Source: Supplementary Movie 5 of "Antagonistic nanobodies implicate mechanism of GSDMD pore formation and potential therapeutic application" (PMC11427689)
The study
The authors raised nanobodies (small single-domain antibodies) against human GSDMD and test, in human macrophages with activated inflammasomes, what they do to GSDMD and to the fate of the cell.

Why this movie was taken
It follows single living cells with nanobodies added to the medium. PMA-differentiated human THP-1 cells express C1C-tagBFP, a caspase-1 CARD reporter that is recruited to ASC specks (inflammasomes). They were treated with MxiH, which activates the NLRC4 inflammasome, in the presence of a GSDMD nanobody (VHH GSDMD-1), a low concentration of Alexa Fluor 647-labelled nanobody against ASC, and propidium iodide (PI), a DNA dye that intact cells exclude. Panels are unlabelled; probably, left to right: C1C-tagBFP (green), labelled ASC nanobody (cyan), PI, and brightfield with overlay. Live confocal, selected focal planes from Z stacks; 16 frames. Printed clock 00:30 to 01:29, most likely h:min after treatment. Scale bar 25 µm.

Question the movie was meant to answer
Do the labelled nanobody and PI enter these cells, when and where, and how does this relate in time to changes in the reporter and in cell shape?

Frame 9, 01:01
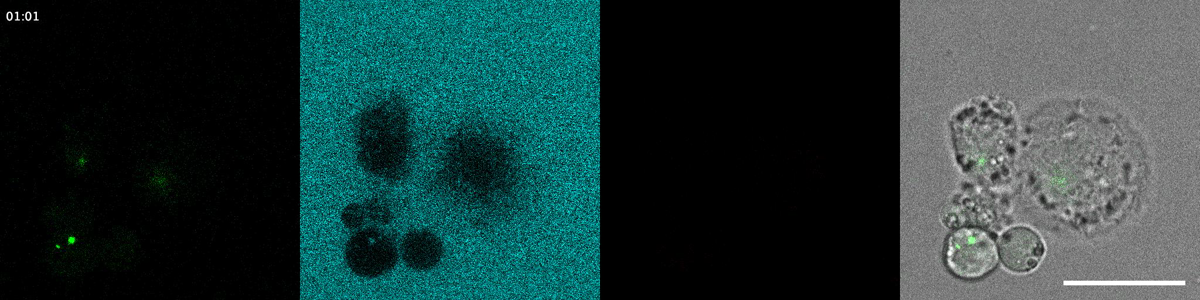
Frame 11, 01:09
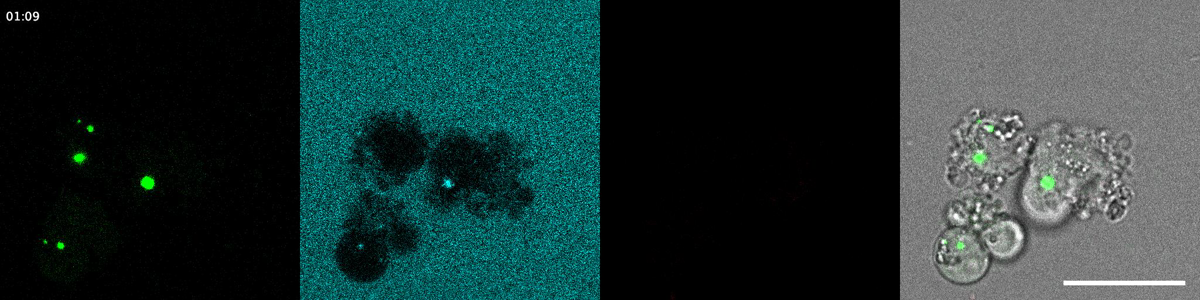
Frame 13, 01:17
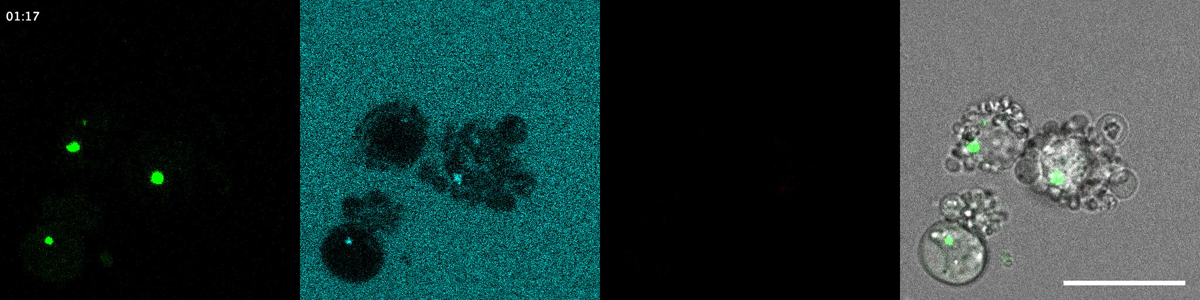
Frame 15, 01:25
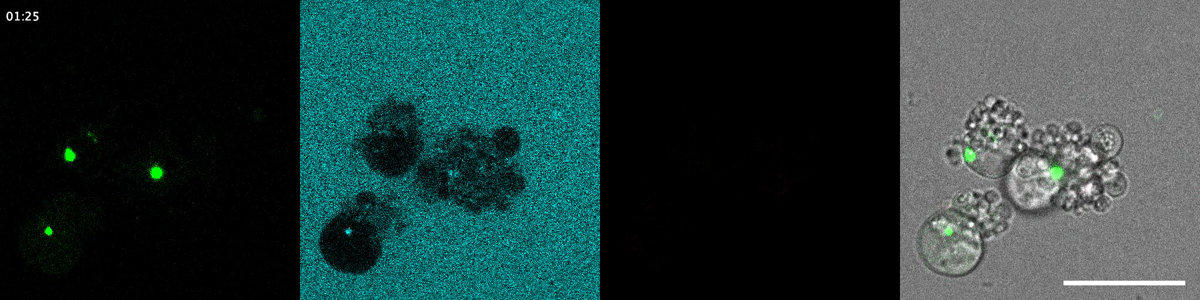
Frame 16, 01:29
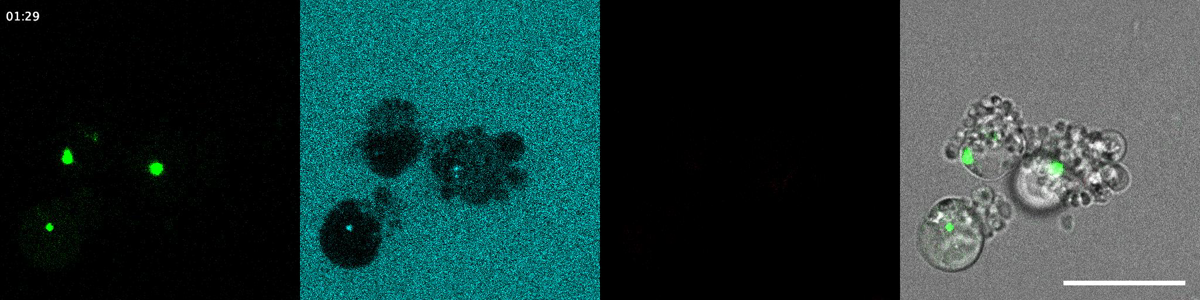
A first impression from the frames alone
A large, bright speck stays unlabelled although its cell breaks up like its neighbours. Frames: from 01:05 the middle cell's speck is as conspicuous as the large cell's in the reporter channel but carries no clear nanobody, even after blebbing at 01:09. A weak nanobody spot in this cell at 01:29 lies roughly 2 µm from the speck, so it does not count as label. Inference: this cell may have opened few or no pores, or resealed them, while still running the death programme. Apoptosis-like break-up would then be separable from GSDMD permeability within one cluster. Hidden ASC epitopes are the alternative.

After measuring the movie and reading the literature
"Unlabelled" speck carries weak label in another slice
One dying cell's inflammasome speck looks free of nanobody in this movie, but another movie of the same cells at other focal planes shows weak label on it before the cell breaks up, and label that weak would be missed in the later frames here.

The first reader saw one cell's bright speck stay free of nanobody while its cell broke up, and inferred that the cell may have opened few or no pores. What cannot be tested comes first: the full Z stack, staining after permeabilisation, and Figure S11 of the paper were not available.

The appearance in Movie 5 is real. At 01:09-01:29 the middle speck averages -4.6 grey levels against its surroundings, no different from shifted positions in the same cell (65% as high), while the lower speck gives +122.6 with the same test. The cell blebs in brightfield.

Yet the claim 'unlabelled' does not hold. Movie 4 shows the same three cells at other planes. There, at 00:49-01:05 and before blebbing, the middle speck carries weak cyan: +14.7 on average, raised in 4 of 5 frames, where the highest of 850 shifted positions reaches 6.7. That is the first reader's own refuting result, with reservations: I chose the window after seeing the data, neighbouring positions are correlated, single frames alone were equivocal, and the peak lies 0.4 µm off centre. Bleed-through is not the cause, since the same speck with as much reporter signal shows no cyan later.

The later blank frames cannot overturn this. A spot of peak 20 added in the computer to frames 11-16 was not detected and one of 30 was marginal. Plane matters as well: at 01:05 the large cell's speck reads +4.5 in Movie 5 and +180.5 in Movie 4, though its saturated reporter looks alike in both. That near-complete loss occurred in 1 of 4 comparable time points; partial loss in all 4.

Measurements against my reading: in Movie 4 at 01:21-01:29, in planes that differ from Movie 5, the middle speck again shows no label (-1.6), and at 01:09-01:17 the single shared plane shows the large speck strongly and the middle one not at all. So label here is truly weak or badly placed, not merely overlooked strong label.

Seen, then: a speck with about a tenth of its neighbour's label in one plane before break-up, and none detectable later. Untested: whether less nanobody entered, or the speck bound less of it. I do not extend this beyond one cell. In Movies 3 and 6, 4 of 4 central specks became labelled; two spots cut by the border in Movie 3 could not be judged.

The wider idea is not new. The source paper shows apoptosis with blocked pores (Fig. 5), and caspase-1 apoptosis without GSDMD is published (PMC6505044).

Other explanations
(a) Practically no pores in this cell while apoptosis proceeds: about 0.1. For: no label in two planes at frames 14-16, dark cell body. Against: weak label in Movie 4; the lower cell's body is equally dark and its speck is bright, so darkness does not exclude pores. 
(b) Fewer or shorter pores than in the neighbours, hence weak label: part of the best explanation; not separable from (c) here. 
(c) ASC-poor speck or hidden epitope, so weak binding despite entry: about 0.15. No permeabilisation test. Against hiding by density: an ASC nanobody reaches the dense core (PMC10690566). 
(d) The weak Movie 4 cyan is a nearby nanobody-containing vesicle or membrane fold, not the speck: about 0.05-0.1. For: single-frame puncta elsewhere are as bright, and the peak is 2 px (0.4 µm) off centre. Against: it stays with the moving speck in 4 of 5 frames.

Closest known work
Nearest: PMC11427689 (source, opened): inflammasome-driven apoptosis with pores blocked, and specks labelled through transient pores in the same assay. Left as new: at most that one cell's speck is about ten times less labelled than its neighbour's, which is not a finding on its own. 
PMC9174887 (opened, passages): AF647 VHH-ASC enters THP-1 cells and labels specks; GSDMD deletion prevents it. Same probe; nigericin pyroptosis, not nanobody-induced apoptosis. 
PMC6505044 (opened, passages): caspase-1 apoptosis with blebbing in GSDMD-deficient cells. Same separability, by gene loss. 
PMC10690566 (opened, passages): ASC nanobody penetrates the dense speck core. 
PMC10692205 (opened; passages returned held nothing relevant). 
PMC7190276, PMC6294780 (search results only, not opened).

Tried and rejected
Movie 4 frames 11-13 as a second plane: rejected, identical images. Bleed-through for the weak cyan: rejected, see best explanation. Dark cell body as proof of no pores: rejected. Off-speck spot at 01:29 as distinct nanobody: rejected. Single-frame null tests of the weak label were equivocal (0.05, 0.34, 0.006, 0.006, 0.04), so I ran the joint test. The first script failed. Cell names printed in checks are wrong in a few Movie 4 frames; coordinates were used.

